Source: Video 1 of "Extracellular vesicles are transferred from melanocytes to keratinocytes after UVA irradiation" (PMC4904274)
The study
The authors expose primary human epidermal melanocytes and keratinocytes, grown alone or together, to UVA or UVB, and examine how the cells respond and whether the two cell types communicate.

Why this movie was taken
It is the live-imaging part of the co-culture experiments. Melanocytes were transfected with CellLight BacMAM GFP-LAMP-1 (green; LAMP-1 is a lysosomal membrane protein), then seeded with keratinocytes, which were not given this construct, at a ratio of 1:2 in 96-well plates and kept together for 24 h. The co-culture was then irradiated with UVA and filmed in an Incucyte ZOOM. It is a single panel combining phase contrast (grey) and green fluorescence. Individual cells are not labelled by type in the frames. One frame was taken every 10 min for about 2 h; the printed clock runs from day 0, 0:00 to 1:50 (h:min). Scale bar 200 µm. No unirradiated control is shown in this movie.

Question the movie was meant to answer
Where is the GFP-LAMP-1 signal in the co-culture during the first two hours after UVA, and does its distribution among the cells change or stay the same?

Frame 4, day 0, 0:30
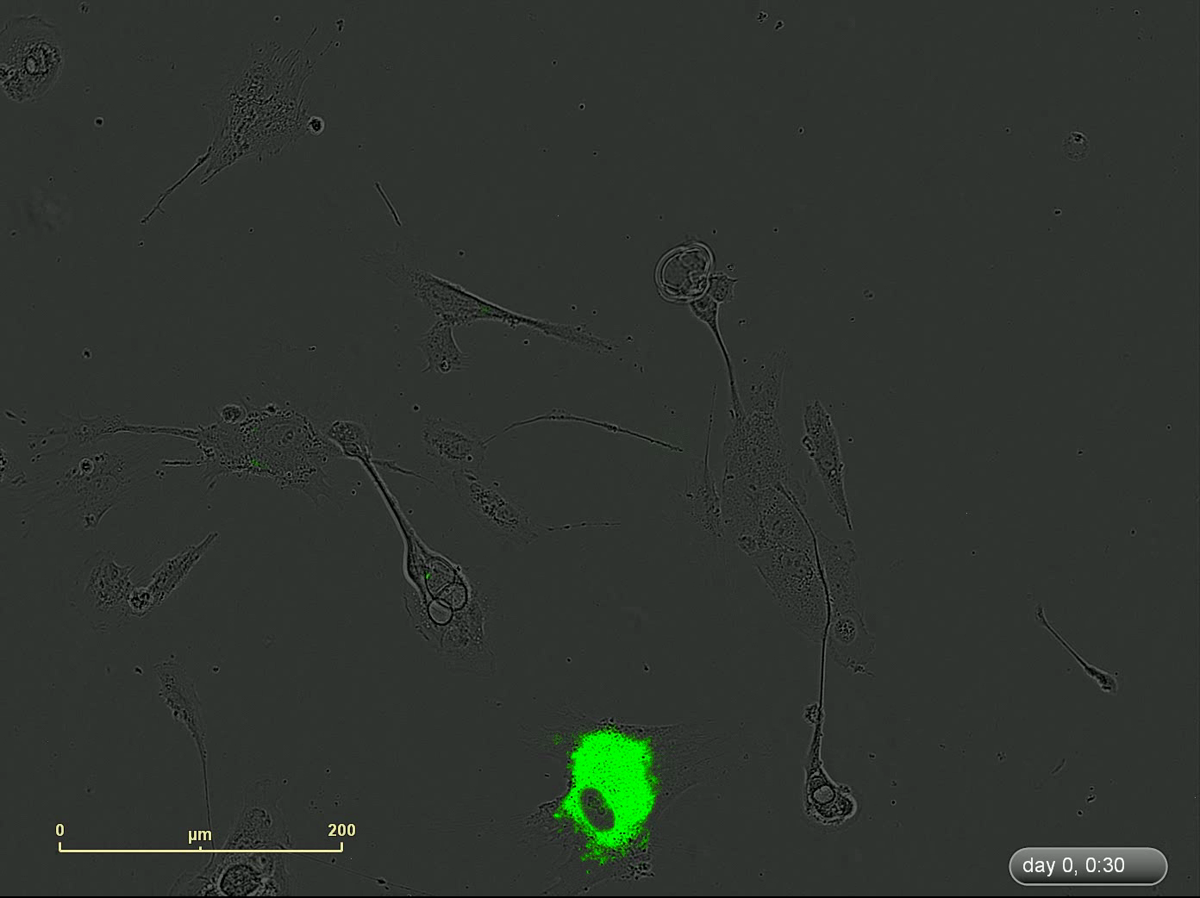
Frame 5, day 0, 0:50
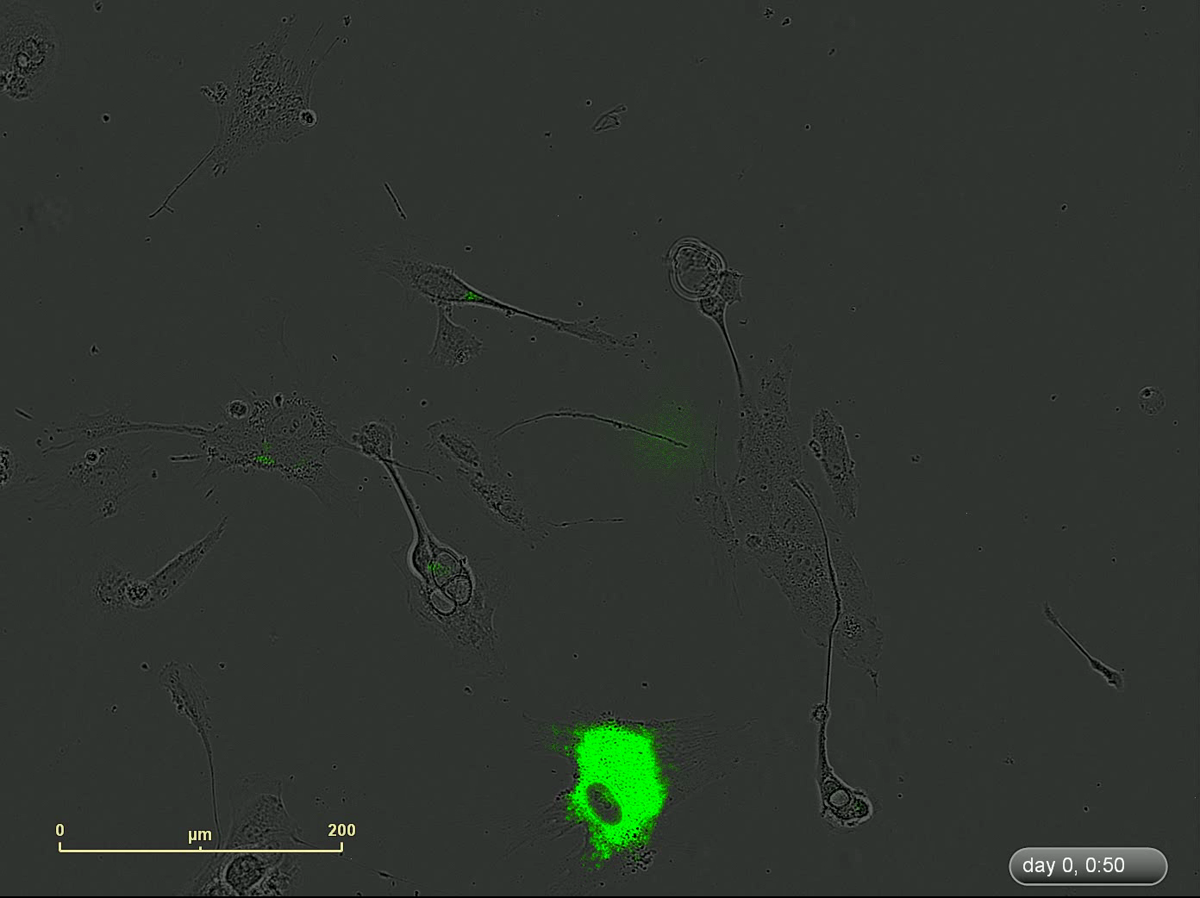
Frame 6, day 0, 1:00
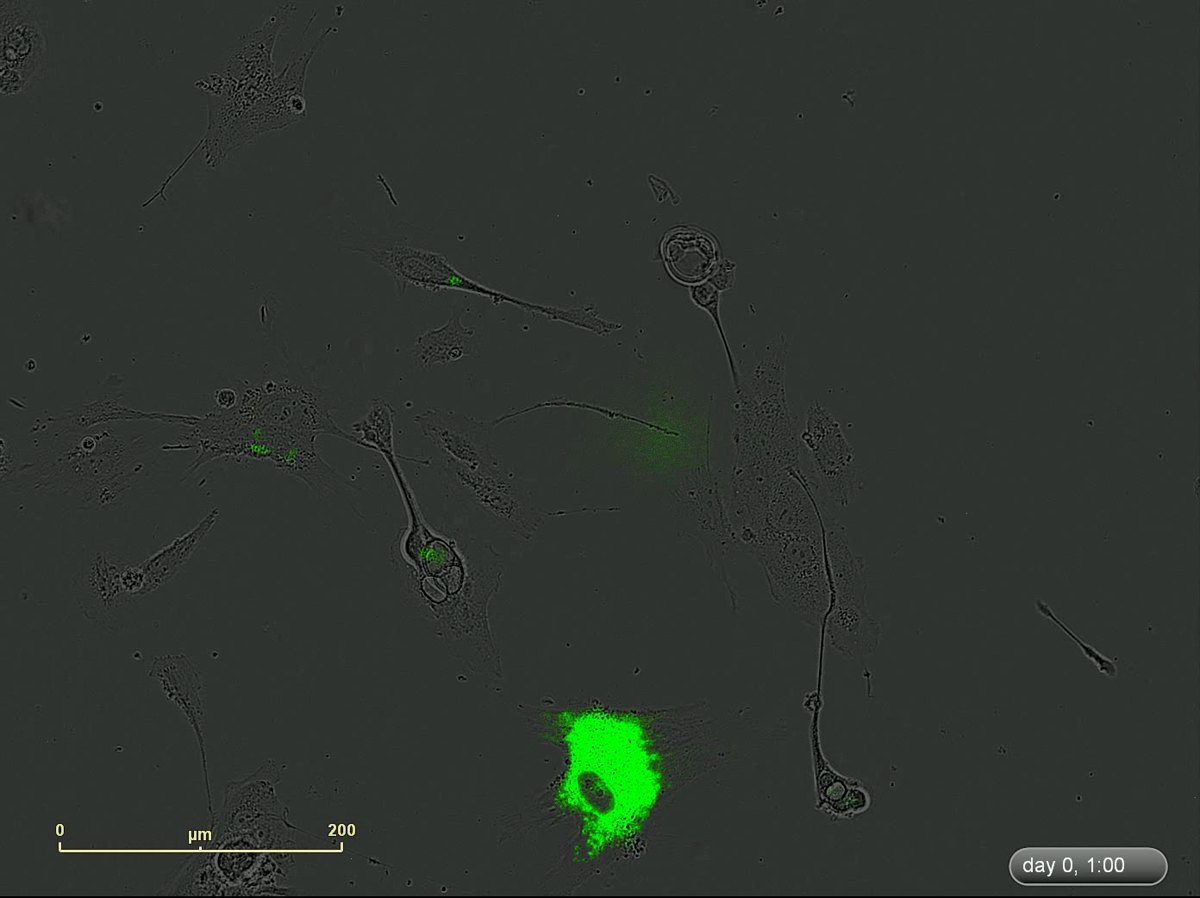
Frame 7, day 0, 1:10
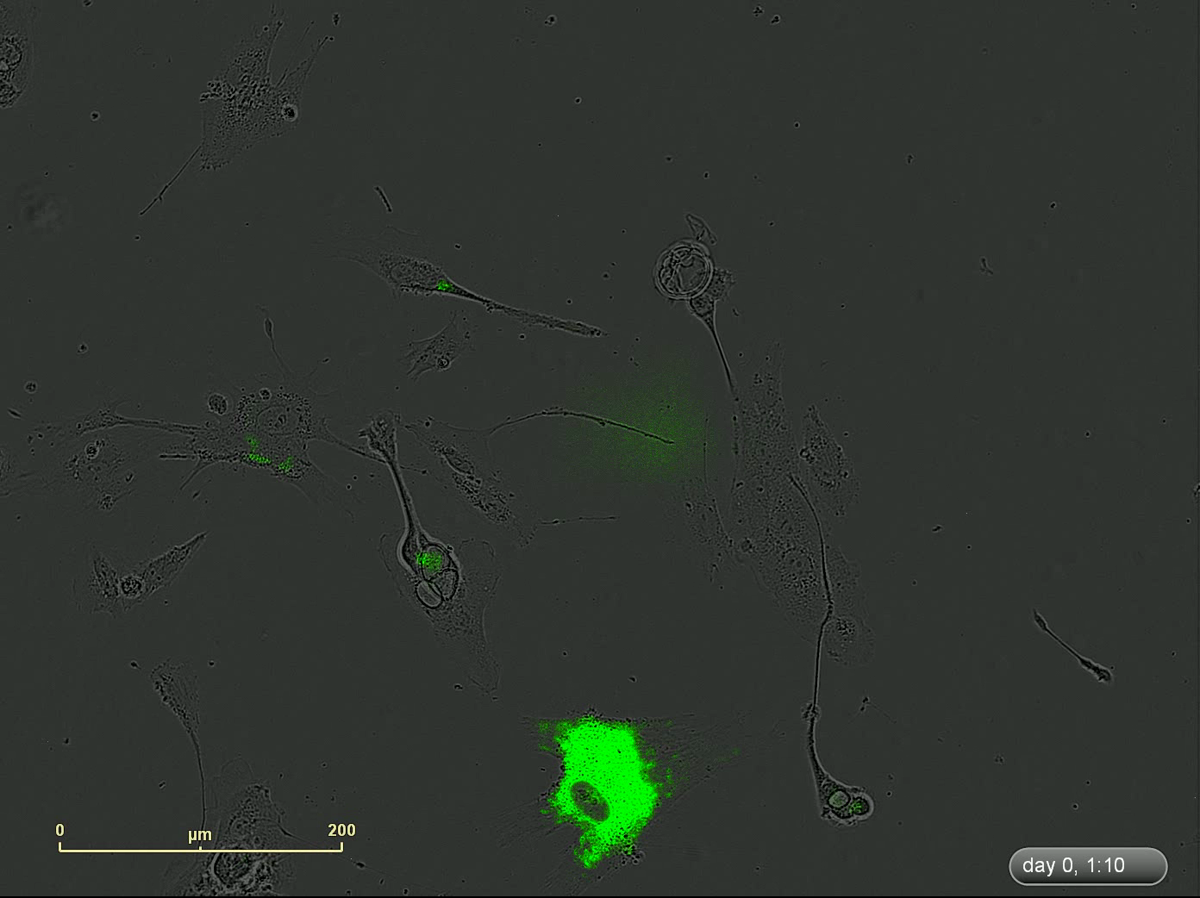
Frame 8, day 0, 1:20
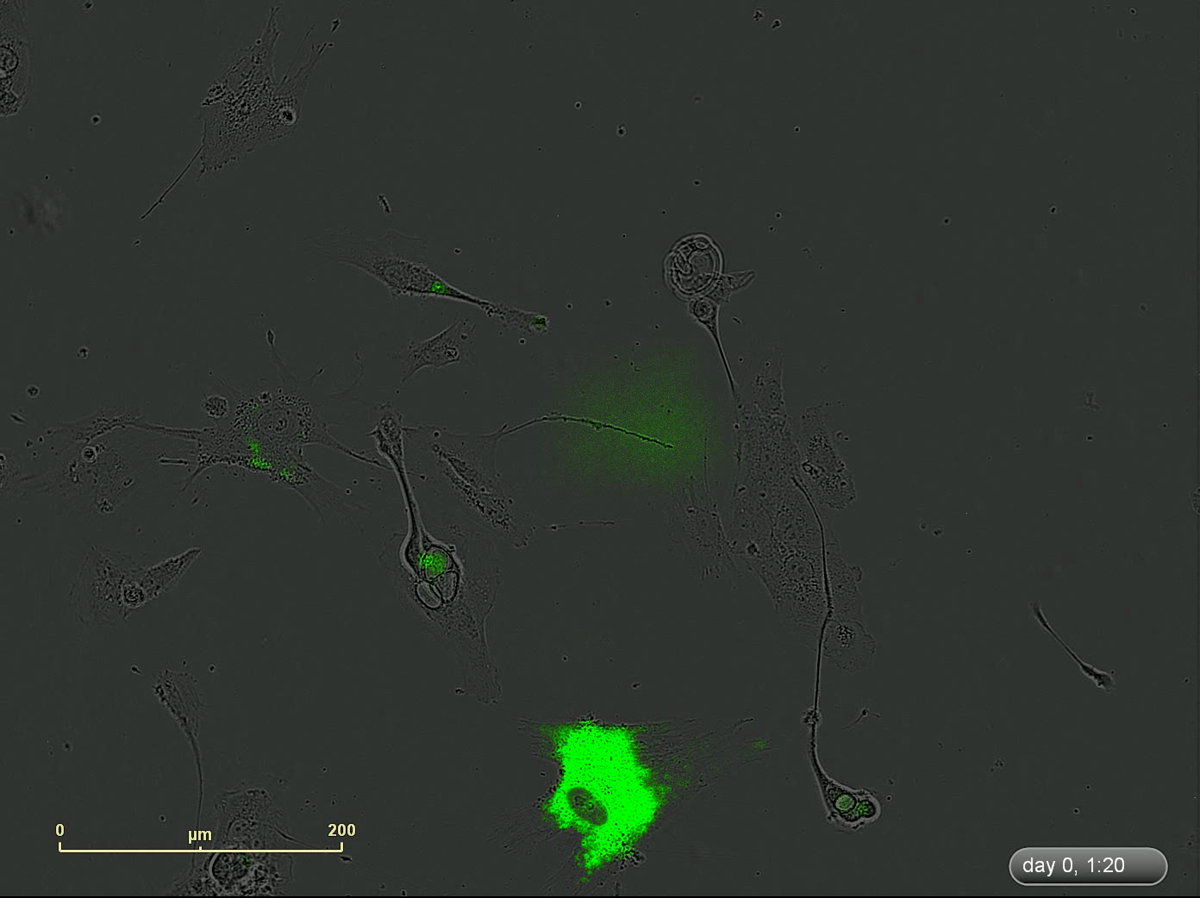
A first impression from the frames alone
Signal builds over one granular compartment while adjoining smooth vacuoles stay mostly dark. Seen: a speck at 0:30 beside the rounded compartments becomes a patch that by 1:20–1:50 takes the round shape of the uppermost one, which looks granular. The smoother compartments pressed against it stay dark until late, when only a streak or wedge appears along one of them. A uniform rise in detection does not by itself explain this selectivity. Inference: the compartments may differ in identity, for example one endolysosomal or autophagic and the others macropinosome-like, with membrane or content arriving progressively. The granular one could instead be the nucleus with lysosomes above it, or degradative content that is autofluorescent.

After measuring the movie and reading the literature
Unevenly glowing cell brightens; selective filling not shown
In one cell, green signal does appear over one of three rounded compartments while a neighbour stays dark, but all seven green objects in the field brighten over the same period and a smooth vacuole in another cell also lights up, so the apparent order is mostly an uneven pattern rising above the display cut-off.

No test here can say what the green signal is: there is no nuclear dye, z-stack, raw intensity, untransfected well or unirradiated movie. What can be checked is where it appears and in what order.

In one cell with three rounded compartments, green starts at 0:30 as a speck on the left border of the uppermost compartment and by 1:50 covers most of it. The compartment to the right stays at zero, and a wedge appears late at the edge of the lower-left one. This is well above noise.

The contrast drawn from it fails on counts. The dark right compartment is at least as finely textured before signal as the lit one in 3 of 3 frames. In the only other vacuolated cell examined, a smooth vacuole becomes as bright as the granular cytoplasm beside it (66.8 and 66.4). So 'granular fills, smooth stays dark' does not hold, and phase texture cannot identify these compartments.

The order is largely explained by detection. Seven of seven green objects rise. Subtracting a single number from each object's own last image gives similar values in five of six objects in frames 7-10 (target 43, 31, 25, 6), and in the target predicts lit area closely. Places brightest last are seen first (rho -0.90). Thus a shared rise over an uneven, nearly fixed pattern can produce the sequence, contrary to the first reader's argument.

Several measurements go against a complete account. Frame 5 fits poorly; the core catches up with the border speck; distance from the speck keeps some predictive value; the spindle cell follows its own course; offsets differ between objects in frames 5-6; and fixed-pattern overlap is consistently good in only three of six objects, the others moving and deforming. Movement, refocusing or some delivery therefore remains possible, and delivery that keeps the pattern would look identical.

The paper reads the movie as vesicle transfer to keratinocytes and supports transfer independently by confocal images and cytometry, including UVB, inhibitor and conditioned-medium controls. Nothing here contradicts that. It does not compare compartments within a cell in what I read. That large vacuoles can carry LAMP-1 without being lysosomes is known.

I conclude that the unevenness is real in this one cell, selective filling is not shown, and the time order is mainly a display-threshold effect (about 70%). The chance that neighbouring vacuoles truly differ in gaining LAMP-1 membrane is about 8%. A nuclear dye, z-stack, LysoTracker and an untransfected UVA-exposed co-culture would decide.

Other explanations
1. Progressive delivery to one compartment, e.g. vesicle uptake. For: core catches up with speck; paper shows UVA-dependent, inhibitor-sensitive transfer by cytometry (Figs 3c, 4b, 4h). Against: all 7 objects including haze and bright cell rise together; offset similar in 5 of 6. No vesicle was seen travelling in, but at one frame per 10 min and this resolution that is weak evidence. About 20% as main cause of the order.
2. Compartments differ in identity (endolysosome versus macropinosome). For: one stays at zero beside one near 100. Against: dark and lit ones have like texture; smooth vacuole fills in the other cell; no marker. Open, about 15%.
3. Upper compartment is the nucleus with lysosomes or out-of-focus light over it. For: green appears late over the bright cell's nucleus too; brightest part on the border. Against: that nucleus stays dimmer than its surroundings, while this compartment becomes as bright as its border; no dye. About 25%; compatible with the best explanation.
4. Autofluorescence. For: rounded cells light up after UVA; no spectral or untransfected movie. Against: the paper sees GFP positivity in unirradiated keratinocytes given UVA-conditioned medium (Fig. 3d) and little after UVB. About 15%; compatible.
5. Low-level reporter expression in the dim cells (transfected melanocytes or construct carry-over). For: cell type unlabelled; shared rise. Against: few positive keratinocytes in unirradiated co-culture (Figs 3c, S3). About 25%; compatible.
Rivals 3-5 concern what the signal is and overlap, so figures need not sum to one. All are inference.

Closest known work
Nearest opened: PMC3118192 (LAMP1 passages): large macropinosome-derived vacuoles acquire Rab7 and LAMP1, essentially all of them by 24 h, without merging with lysosomes; drug-treated glioblastoma cells, not UVA, not selective within a cell.
PMC4329815 (review, opened, LAMP passages): vacuoles differ between conditions in merging with lysosomes, and LAMP1 also marks late endosomes and late macropinosomes, so LAMP-1 alone would not identify a compartment.
PMC7822940 (opened, lysosome passages): entotic vacuoles cleared as a huge lysosome through fusion; different setting and probe.
PMC4904274 (source, opened): same reporter and cells, transfer at 2 h; no within-cell comparison.
PMC2796722: not opened, abstract only; phagosomes acquire V-ATPase from endosomes.
Left as possibly new: only that one compartment stays dark beside an equally textured lit one, in 1 cell; unproven.

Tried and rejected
Unrestricted disc spreading from the speck: overlap 0.39-0.47, but this was a weak rival, so spread confined to the final lit area was tested too; it scores 0.46-0.86, still below fixed pattern's 0.75-0.92. Pure gain for the target: overpredicts area in frames 6-9. One strict ramp for the whole field: rejected, offsets and gains differ, the spindle most. Correlation of total curves (0.73-1.00) is weak, since all rise; increments correlate 0.60-0.94 among five objects but -0.25 to 0.24 for the spindle. Coarse texture: no separation. Compression noise: rejected, the right compartment and early frames stay at zero. Literature on BacMam carry-over and GFP recovery gave no direct test.

